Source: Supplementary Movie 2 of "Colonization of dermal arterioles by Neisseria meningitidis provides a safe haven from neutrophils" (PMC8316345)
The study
The authors graft human skin onto immunodeficient mice, so that human dermal vessels join the mouse circulation and carry mouse blood, and use intravital imaging to study neutrophils during infection.

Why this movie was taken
It is a test of the model with an inflammatory stimulus, human TNFα (0.5 µg) injected under the graft of SCID/Beige mice; the description mentions no bacteria. Human endothelium is grey (UEA-1 lectin), mouse endothelium red (anti-mouse CD31), mouse neutrophils magenta (anti-Ly-6G). Images are maximum-intensity projections of spinning-disk confocal z-stacks; the methods give one stack every 30 s for 30 min, at 3 and 4 h after TNFα. Two fields are shown in turn: a chimeric human/mouse vessel, colours merged (clock starts 03:00:00, scale bar 20 µm), then a human vessel segment (scale bar 10 µm), shown in the last frame as separate endothelium (left) and neutrophil (right) panels, clock 04:12:30. The clock (hh:min:sec) is not continuous between fields.

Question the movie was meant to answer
How do mouse neutrophils behave in human and mouse vessels after TNFα treatment, and do they interact with the human endothelium?

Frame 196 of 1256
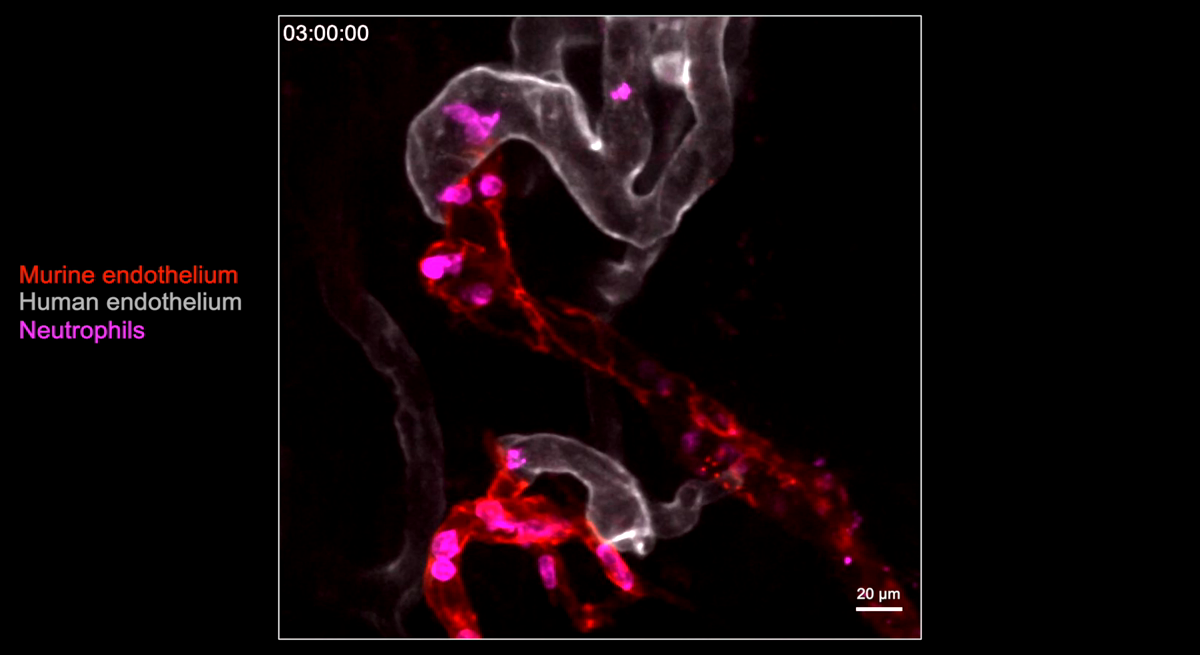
Human dermal vessels in this graft have joined mouse vessels, so mouse neutrophils travel in one bloodstream across walls built by two species. UEA-1-labelled human endothelium meets CD31-labelled mouse endothelium below the wide human bend and at the ends of the lower human arc, whose adjoining outlines suggest continuous channels.

In resting skin, most neutrophils pass through quickly. From other work, TNFα makes endothelium display selectins, integrin ligands and chemokines, so neutrophils roll, arrest, crawl and sometimes leave, mainly in postcapillary venules. The experiment probes whether mouse neutrophils can carry out these steps on human endothelium, where receptor–ligand pairs across species may not all match.

Three hours after TNFα, Ly-6G-positive neutrophils already occupy both vessel types. They are most crowded in the lower mouse branches, where some are elongated along narrow vessels, and they also gather near the upper junction. Fewer occupy human segments: an irregular cell or small cluster in the wide bend, one in a branch above, and one at the lower arc's junction. The irregular outline could reflect spreading on activated endothelium, but one projected frame cannot separate adhesion from slow transit, or cells inside the lumen from cells above or below it. Without an untreated field, I can't attribute their number to TNFα.

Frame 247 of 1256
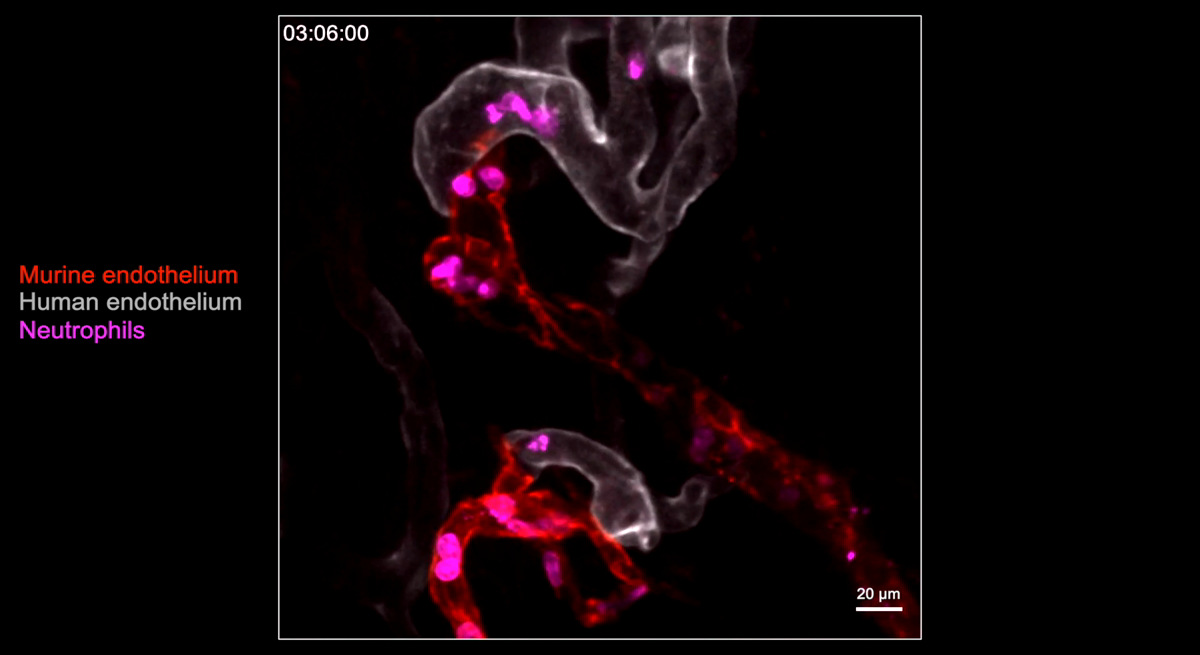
Mouse neutrophils remain on human endothelium for minutes and change position slowly while reshaping, which favours adhesion and crawling over free transit. The irregular signal in the wide human bend resolves into at least two neutrophils within 30 s; they bunch together, then spread into lobed, strung-out forms roughly 20 µm along the bend by 03:06. That averages about 3 µm/min, far below blood flow or typical rolling. At the lower junction, another neutrophil advances several micrometres from the mouse–human boundary onto the human arc.

Underneath, integrins probably grip endothelial ligands while actin drives protrusion and contraction, as in crawling neutrophils elsewhere; neither is labelled here. In mouse vessels, two neutrophils hold position by the upper junction, one rounding up from a tapered shape, and a pair stays put in the lower branch, whereas an elongated cell leaves the nearby limb. In the upper human branch, a small cell crawls about 28 µm down to the fork by 03:05, nearly 6 µm/min, then backs up slightly. At 03:06 it is gone and a cell sits some 30 µm higher, so it has probably detached and a newcomer arrived within 30 s. No exit into tissue is clear.

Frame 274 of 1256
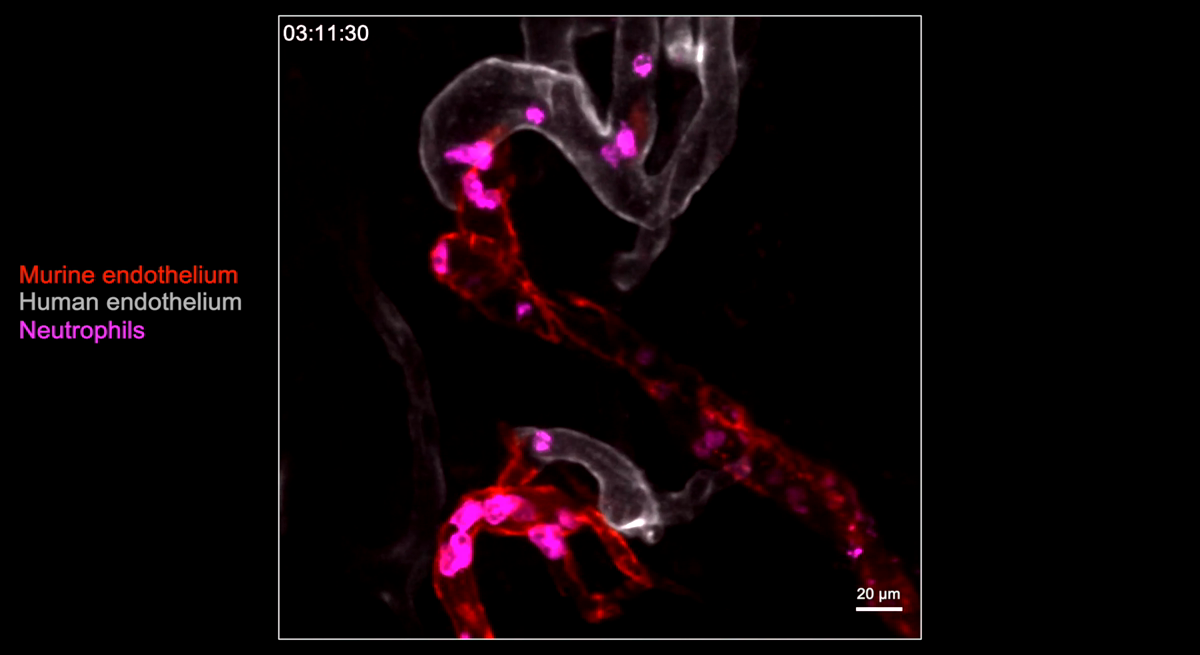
Neutrophils are now patrolling the human wall, which strengthens the case for adhesive crawling. The group in the wide bend breaks up by 03:07:30. One cell, probably from its leading edge, reaches the fork after about 20 µm in a minute. A second crawls there at roughly 10 µm/min, the mean speed in inflamed mouse venules elsewhere (PMC4007766), and joins it by 03:10. A third follows more slowly in the same direction. This shared route could reflect shear-guided crawling or local chemokine, but neither is labelled. CD31-positive specks collect beside the fork from 03:08:30, perhaps platelets.

From 03:09 a neutrophil elongates out of the mouse loop and climbs to just below the upper junction, where another flattens and sends a pointed process along the human side, suggesting recruitment across the species boundary. By contrast, the lower arc's neutrophil stays near its entrance and the upper-branch cell lingers, both reshaping, so firm arrest also occurs on human endothelium. In the lower mouse branches, the pair that had held still moves off down its limb from 03:08 and other neutrophils fill its place by 03:10, so crowding there is mobile.

A small Ly-6G-positive body appears just beyond the loop's CD31 outline. It could be an emigrated cell, a fragment or a cell in a poorly labelled vessel; projection can't tell.

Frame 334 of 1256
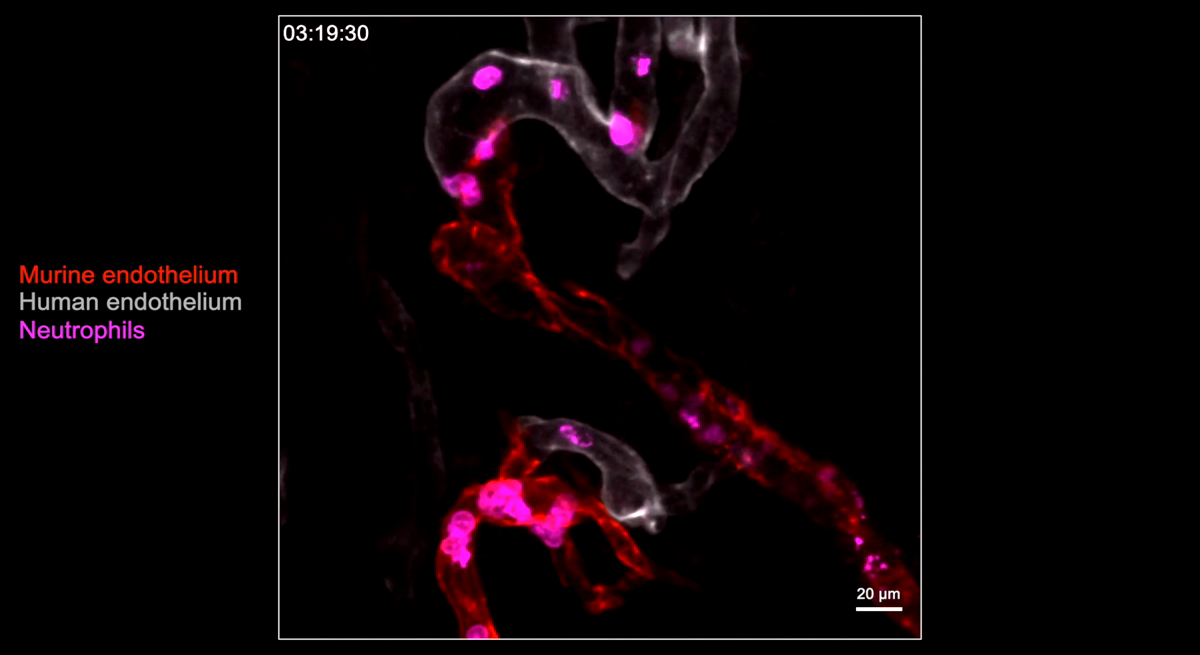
Neutrophils are now crossing from mouse into human endothelium, so the species boundary does not stop crawling. The cell below the upper junction joins the group on the human side by 03:13, leaving a small Ly-6G-positive piece at the mouse side wall, where the arrowhead points. It shrinks and is gone by 03:15; it could be a retracting tail or an attempted exit. The loop's last bright cell then climbs the neck. By 03:17:30 a rounded neutrophil, probably from the junction group, appears farther along the human bend and crawls at about 9 µm/min. Another of the group probably drops back towards the neck and meets the climbing cell at the boundary, so movement there is not one-way.

Adhesion varies between cells: the upper-branch neutrophil holds its place, the fork pair compacts into one mass, and the lower arc's cell lingers until 03:15 before stretching inward. Local ligand or chemokine differences may explain this.

The small body by the loop, which I had thought might be a fragment, is probably a motile neutrophil: it follows the mouse vessel at roughly 12 µm/min, away from the junction, inside or along its outer surface.

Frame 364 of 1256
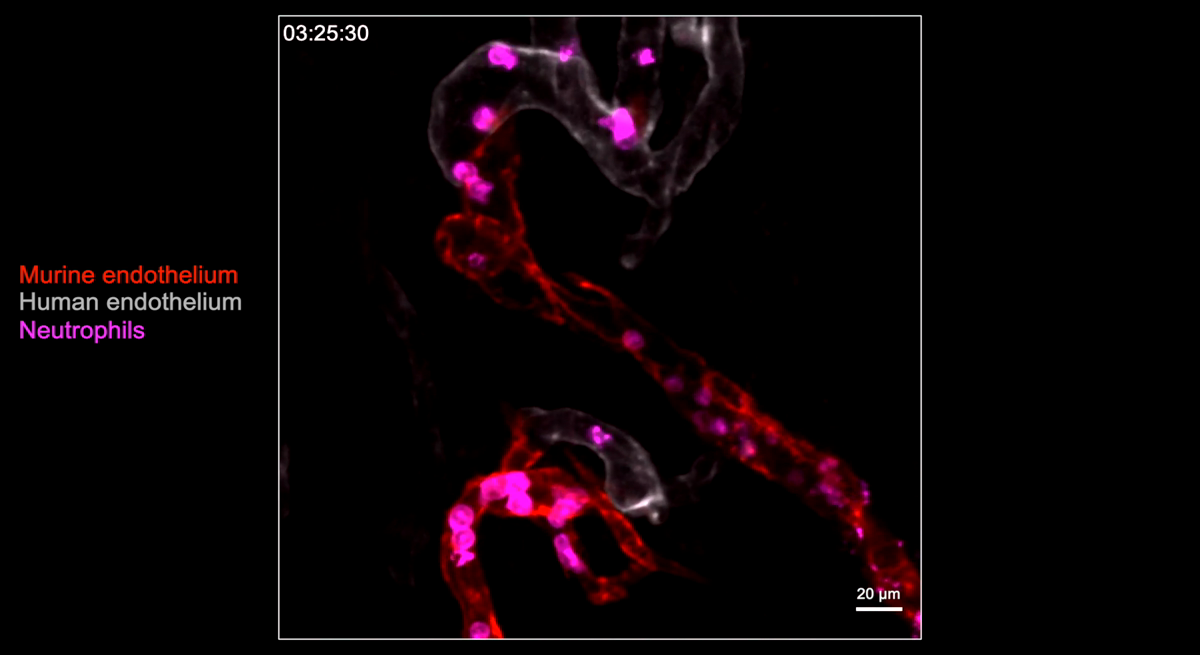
Neutrophils now adhere in two modes, a fast crawl in one cell and slow creeping or arrest in most others. In the mouse vessel, the motile body, probably the cell followed earlier, stretches, rounds and then branches as it continues away from the junction at roughly 11–13 µm/min until 03:24:30. Its changing protrusions support a whole crawling neutrophil. Rounder cells beside it barely shift, so bulk flow isn't carrying everything along, though projection still hides whether it lies inside the lumen.

On human endothelium, the junction cell retracts its pointed process and rounds up, while the lower arc's neutrophil creeps about 10 µm inward. The cell beyond the bend climbs slowly toward the branch above, while the fork mass stays put.

In the lower mouse network, a neutrophil elongates into a narrow limb from 03:21 and separates from the crowd by 03:25:30, probably by actomyosin-driven squeezing. Integrin release or local chemokine may set these different speeds; neither is labelled. No exit into tissue is clear.

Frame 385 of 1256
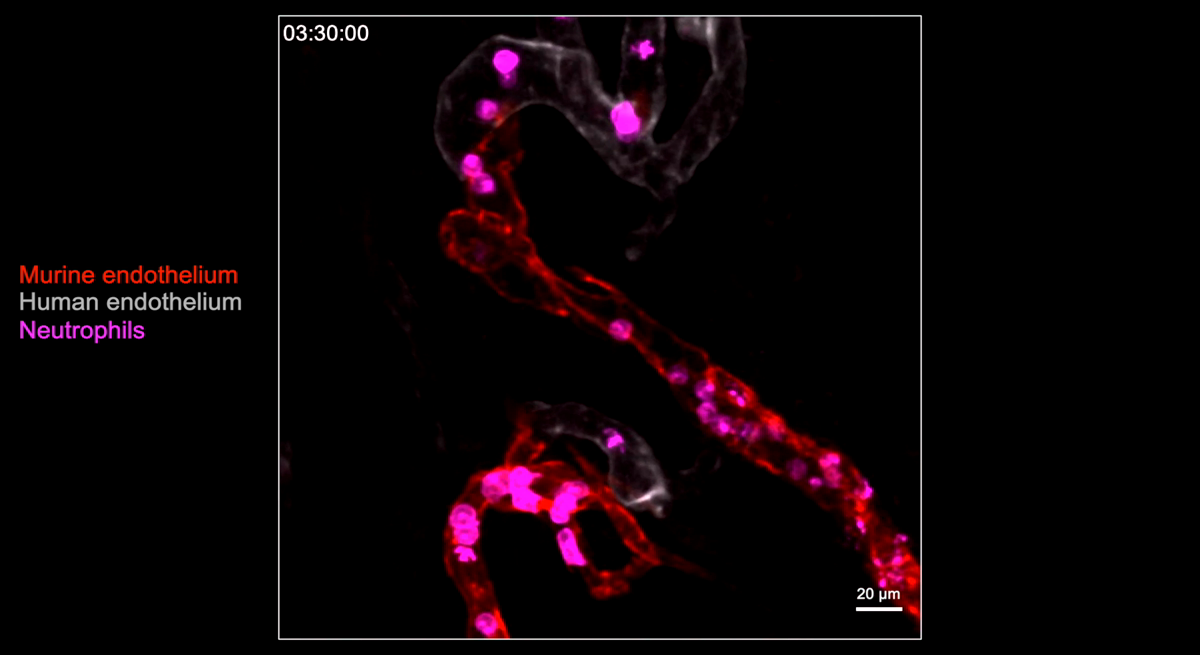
The human and mouse walls now hold most neutrophils in place, while a few keep crawling. On human endothelium, the junction pair and the upper-branch cell move little except with the tissue, and the fork mass retracts its side process and rounds up, as expected if protrusion stalls while adhesion persists. Two human-side cells do advance: one climbs out of view along the branch beyond the bend, at about 4 µm/min, and the lower arc's neutrophil creeps some 7 µm deeper.

In the mouse vessel, a bright cell, probably the fast crawler, continues away from the junction at roughly 12 µm/min until it blends with others around 03:28. A rounded neutrophil inches the opposite way, arguing against passive transport and for self-propelled crawling.

In the lower network, the squeezing cell pulls back against the crowd by 03:27, then lengthens again and by 03:29:30 is a separate rod filling its narrow limb. It is therefore probing rather than advancing steadily, and confinement may help retain it. Small Ly-6G signals emerge inside a CD31-outlined ring on the mouse vessel after 03:28; neighbouring cells brighten too, so a focus shift could explain them, and I can't call this exit.

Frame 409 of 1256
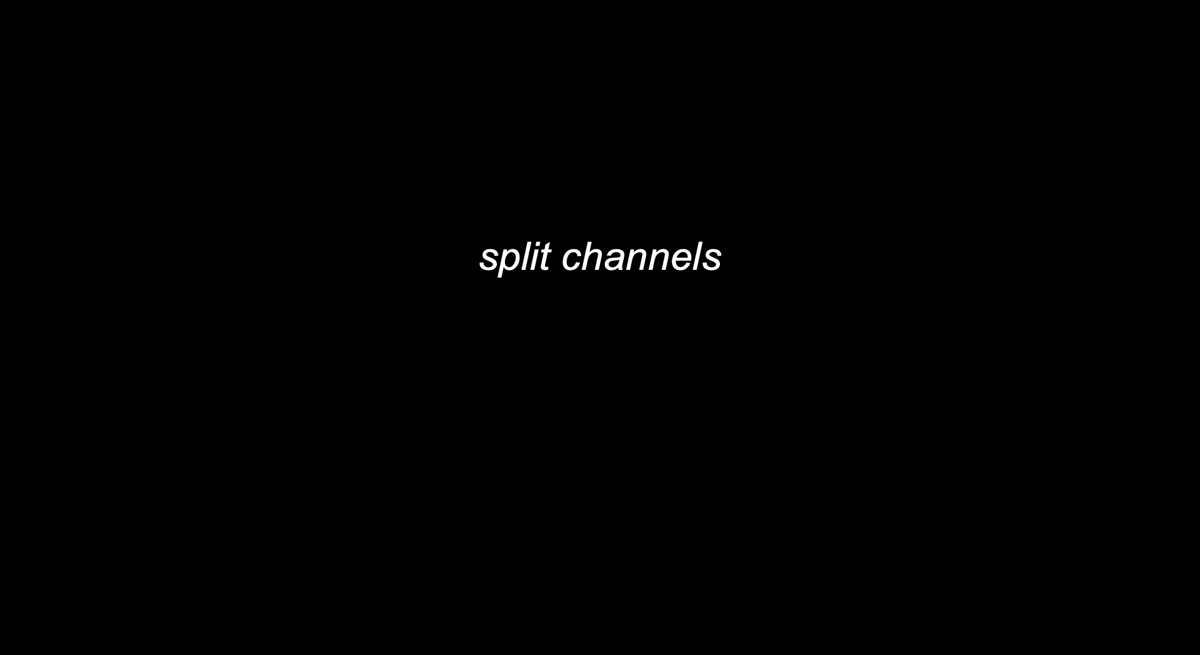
The neutrophils give no new evidence here, because the sequence has been replaced by a title card, "split channels"; their disappearance is an edit, not a loss of adhesion.

At 03:30, where the merged view stopped, mouse neutrophils were still held on human endothelium at the junction, the fork and inside the lower arc, and crowded in the mouse branches. Over that half hour they supported slow crawling, arrest and passage from mouse to human wall, but no clear exit into tissue.

Viewing Ly-6G apart from the endothelial markers should show neutrophil outlines and protrusions that the vessel signal obscures, and whether the endothelial outline itself changes where cells sit. It won't reveal the integrins, selectins or chemokines probably responsible, nor, in projection, settle whether a cell lies inside or outside the lumen.

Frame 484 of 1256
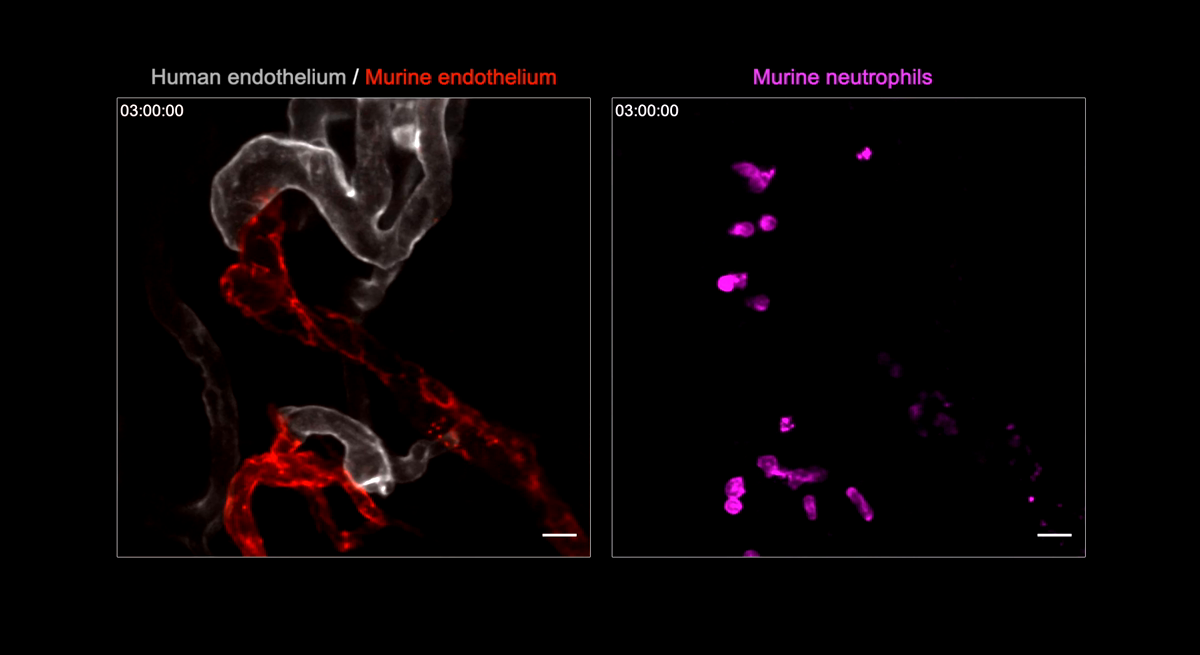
The neutrophils haven't moved on: the movie has restarted the same field at 03:00:00 with the endothelium and Ly-6G apart, so these are the same cells, not fresh recruitment.

Separated, the human wall traces a smooth, unbroken outline with no obvious gap where neutrophils sit, although fine junctional openings would escape this projection. CD31 extends a short way onto the human bend, so the two endothelia probably interlock at the junction, though overlap in depth is possible. A thin, twisting continuation of the lower human arc also reaches the diagonal mouse vessel, suggesting a further connection.

Neutrophils take shapes that fit their vessels: spread and lobed in the wide human bend, compact in the mouse neck and loop, and rod-like in the narrow lower mouse limbs, where walls probably squeeze them. Faint Ly-6G signals along the diagonal vessel could be deeper or poorly labelled neutrophils, or fragments.

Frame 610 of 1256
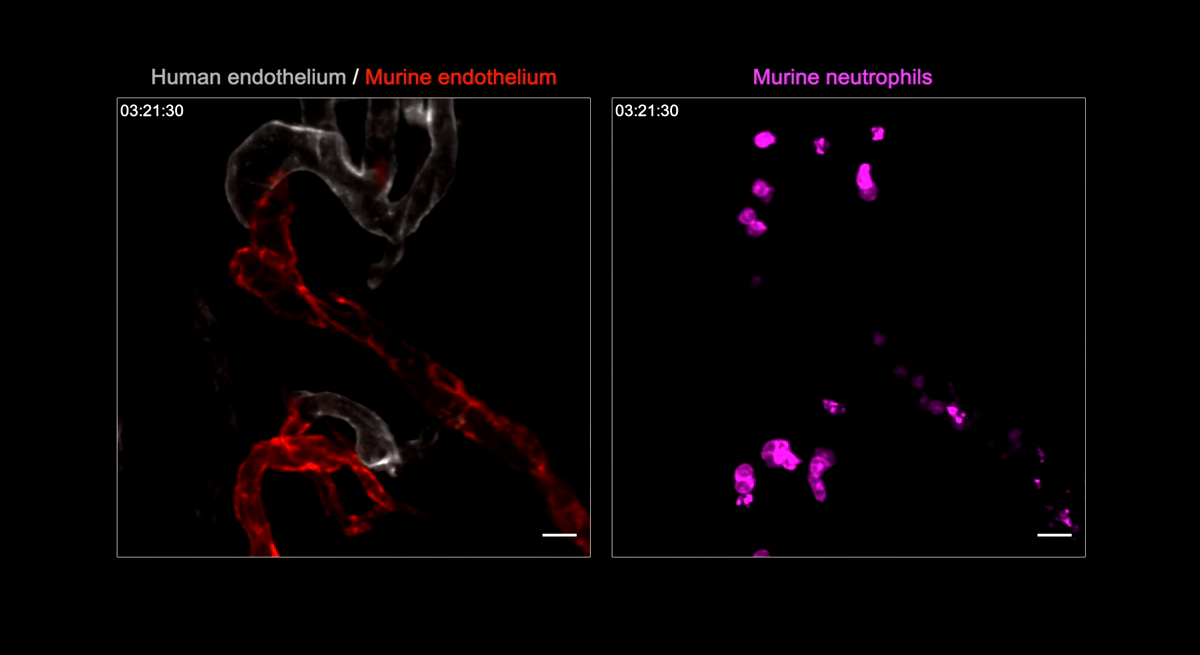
The replay lets Ly-6G, a surface protein, outline single neutrophils, and shows them repeatedly joining and separating while staying in contact with the walls. In the lower mouse network, cells link into a roughly 50 µm chain along the arch between 03:08:30 and 03:13, then draw into compact clusters by 03:17:30. A rod-shaped cell in the outer limb has meanwhile left. Crowding at a branch probably brings them together, with contraction rounding them up; chemical signalling between neutrophils, known in other tissues, is also possible.

On human endothelium, the fork mass, compact at 03:17:30, lengthens into two lobes by 03:21:30, so it is probably two cells in contact. Beside it, scattered CD31-positive specks gather into one patch between 03:08:30 and 03:10, which then persists. Bright neutrophils in the nearby bend carry no such signal, so bleed-through is unlikely. Platelets or other CD31-bearing blood cells collecting there would fit the way it assembled; mouse endothelium coming into focus is less likely, though neither is excluded.

The human outline stays smooth under these cells; UEA-1 fades broadly, probably from bleaching or focus drift rather than damage.

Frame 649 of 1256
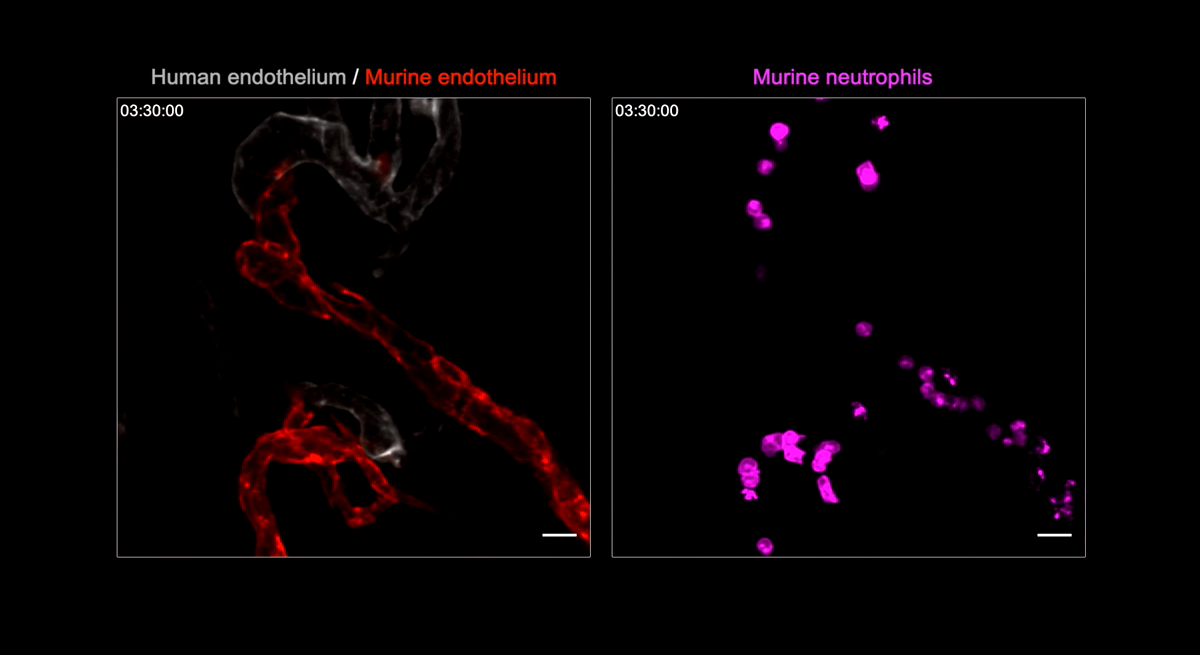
Neutrophils on the human wall still touch and part while remaining attached. A rounded cell at the upper junction advances roughly 8 µm into the wide human bend beyond the tissue's own drift. At 03:27:30 it puts out a small Ly-6G-positive process towards the cell ahead. By 03:28:30 this strand links the two, and by 03:29:30 it is left only as a short tail on the leading cell, which has hardly moved. A protrusion of the rear cell that stuck to the front one, or a small fragment between them, could produce this; one event can't show signalling. The pair behind barely moves, so neighbouring cells differ in motility.

In the diagonal mouse vessel, the faint Ly-6G signals resolve into a row of cell-sized, rounded neutrophils, so most are probably whole cells rather than the fragments I had allowed for. Most keep their places while the fast crawler passes, consistent with arrest. CD31 there sharpens as UEA-1 fades in the human vessels, so a focus shift probably explains their brightening better than new recruitment. The small bodies within the CD31 ring remain ambiguous.

